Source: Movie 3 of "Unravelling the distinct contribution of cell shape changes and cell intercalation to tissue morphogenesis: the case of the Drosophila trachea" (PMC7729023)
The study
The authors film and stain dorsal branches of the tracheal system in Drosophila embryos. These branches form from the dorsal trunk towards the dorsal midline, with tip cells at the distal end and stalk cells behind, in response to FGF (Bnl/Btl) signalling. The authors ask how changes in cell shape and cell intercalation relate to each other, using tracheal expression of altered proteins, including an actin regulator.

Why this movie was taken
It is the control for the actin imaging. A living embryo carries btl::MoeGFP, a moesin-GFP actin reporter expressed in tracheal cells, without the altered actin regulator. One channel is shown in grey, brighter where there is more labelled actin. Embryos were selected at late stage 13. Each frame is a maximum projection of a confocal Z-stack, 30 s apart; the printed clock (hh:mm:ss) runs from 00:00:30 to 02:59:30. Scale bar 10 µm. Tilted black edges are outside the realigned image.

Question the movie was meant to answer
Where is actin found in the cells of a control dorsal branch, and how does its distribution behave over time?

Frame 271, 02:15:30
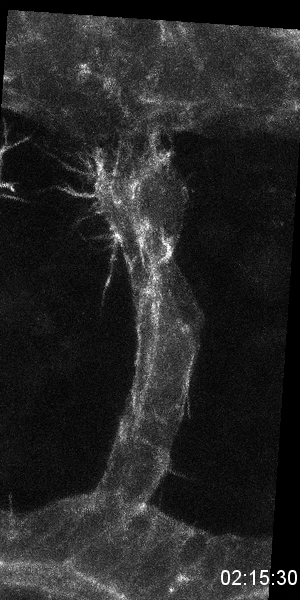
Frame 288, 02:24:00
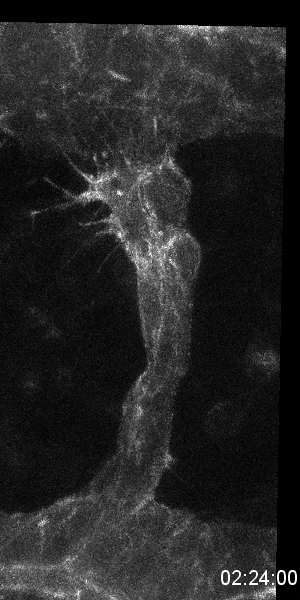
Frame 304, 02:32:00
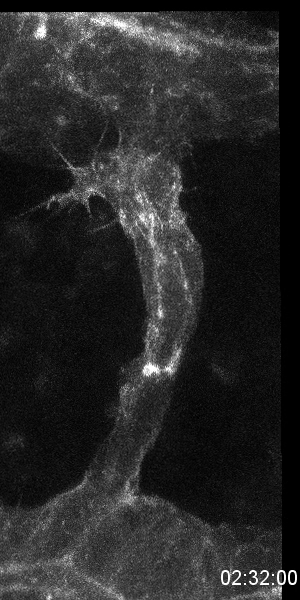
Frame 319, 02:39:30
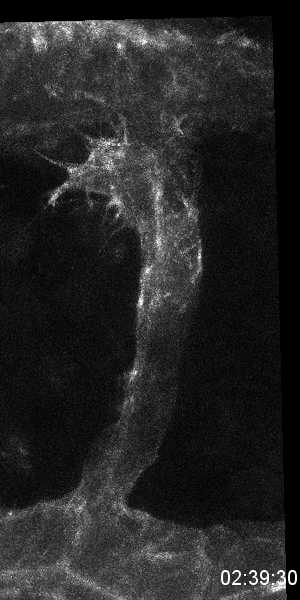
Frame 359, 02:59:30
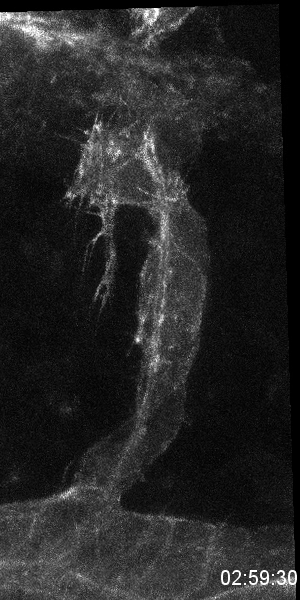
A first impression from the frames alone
Basal actin in the stalk condenses repeatedly into a transverse bar and then an intense flank focus. Seen: a bar with one very bright end crosses the stalk at 02:32:00. A second bar at 02:48:30 becomes, by 02:49:00, a round focus on the leading-cell flank, among the brightest actin in the movie, with a thin line still running to the other flank. By 02:54:00 two smaller foci lie on the opposite flank. Known: cortical actomyosin can condense on this time scale. Inference: stalk cells may actively constrict or retract basally where they meet, using an asymmetric cortical band. The background model has stalk cells mainly stretched passively by the tip while apical junctions remodel, so a recurrent stalk-autonomous basal event would add to it. A collapsing cell tail, or a bleb or ruffle seen edge-on, could look the same.

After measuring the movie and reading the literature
Brief actin bars and bright spots in stalk
In one growing fly airway branch, actin in the stalk twice gathered within about a minute into a bar and a bright spot about 2 µm wide and then faded, but similar short-lived bursts occur along the whole branch, the stalk did not narrow at them, and the authors already describe such flows.

First, what cannot be claimed. Active constriction or retraction by stalk cells needs myosin, tension, a single-cell label and depth sections; none exists for this movie. The two substitute tests did not support it. Across 33 detected actin bursts the stalk was, if anything, slightly wider at the burst (median 0.2 µm; 9 narrower, 16 wider), though brightness can inflate the measured outline. Twelve late bursts were no nearer to the presumed cell boundary than chance, a weak test because the boundary was judged from brightness.

What is seen is real. In this one branch, 2 events match the description. Around 02:32:00 a faint arc brightens into a bar with one intense end, is a spot about 1.7 µm across in the next frame, and is gone a minute later. At 02:48:30 a second bar appears as the outline bulges outward; thirty seconds later there is a round spot about 2 µm wide on the left flank, with a line to the right flank. Smaller spots follow on both flanks. The dorsal trunk stayed still and equally bright and no frames repeat. The second spot is clipped by the display.

These events are not confined to this site or time. With one scale for the whole movie, 30 of 33 bursts fall outside frames 279-359. They include a cup that turns into a bar at the presumed rear of the tip cell and patches near frames 158, 199 and 240. The two bars lie about 4 µm apart. How often bars form is unknown: the automatic bar criterion missed even the two visible ones.

Narrowing was found only just above the first bar; at the bars the width rose or was unchanged. A tightening ring is therefore unlikely. A retracting cell rear, or a bulge or ruffle seen edge-on, remains possible.

In the DiaCA movie the same threshold gave no events, although pasted copies of the control events were always found. That is one branch against one branch, with different cell shapes.

The source paper covers most of this. It reports transient basal flows and occasional perpendicular flows that may mark junctions, shows both in Figure 3c, and reports their loss in DiaCA. Figure 2b shows a similar flank patch without comment; Figures 4, S2 and S3 hold no actin time series. Only the bar-to-spot sequence, twice in one branch, goes beyond it.

Verdict: a real but small detail of a reported behaviour; the proposed stalk constriction is not supported.

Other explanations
Rivals 1 and 3 overlap with the best explanation, so figures do not sum to 100%.
1. Rear-end retraction of the upper stalk cell (active tail contraction), about 20%. For: by eye the line sits where brighter tissue above meets dimmer below (frames 299, 318-321), narrowing just above bar 1, and a brightness limit lying higher at 309-339 (about y 325-345) than at 299-304 (about 402-406). Against: no narrowing at the bars, boundary test at chance, no lasting step after event 2, limit drops again to about 367 by frames 354-359.
2. Circumferential contractile ring, about 4%. For: the line spans both flanks. Against: width at the bars rose or was unchanged, and the focus is one-sided.
3. Bleb, ruffle or overlapping membrane seen edge-on, about 25%. For: outward bulge at 337, rounded edge at 339, width +13.4 px at 337. Untested: no membrane label.
4. Hemocyte, debris or other object, about 3%. Against: the focus grows out of a bar and does not drift in or out; passing round cells are larger and dimmer.
5. Drift, focus or display artefact, about 2%. Against: trunk still and steady, no repeated frames.

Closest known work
PMC7729023 (source; passages and Figures 2-4, S2, S3 opened): nearest known, with the same movie, the same class of transient basal and perpendicular flows, and the same loss in DiaCA. Left as new: only that in 2 instances in this one branch a bar gave way to a one-sided focus within 30 s to 1 min.
PMC12848307 (passages opened): zebrafish vessels form circumferential cortical actin bundles that coincide with inward deformation and vessel narrowing. Same: transverse cortical actin in a slender tube. Differs: endothelium, tension tested, narrowing; no narrowing here.
PMC4759631 (passages opened): basal F-actin pulses like myosin in fly follicle cells. Same: transient basal actin. Differs: tissue, periodicity, tested contraction.
PMC11802916 (abstract in search only): fly macrophages keep a cortical actin network at the rear. A lead, not a test.

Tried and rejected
Drift or refocus (trunk still). Repeated frames. Pinching or constriction at events: 33 events, median width +1.8 px, 9 narrower and 16 wider. Enrichment at the brightness-step boundary (12 events, p=0.48, weak proxy). Uniqueness to the late stalk: 30 of 33 events fall outside frames 279-359. Insensitive detector as reason for few DiaCA events (24 of 24 pasted events found). Automatic counting of bars: failed, the criterion missed even the two visible bars, so it says nothing about bar frequency. Row kymographs showed flickering pulses but no clear fixed site. The membrane channel of Movies 1-2 was looked at but not measured.

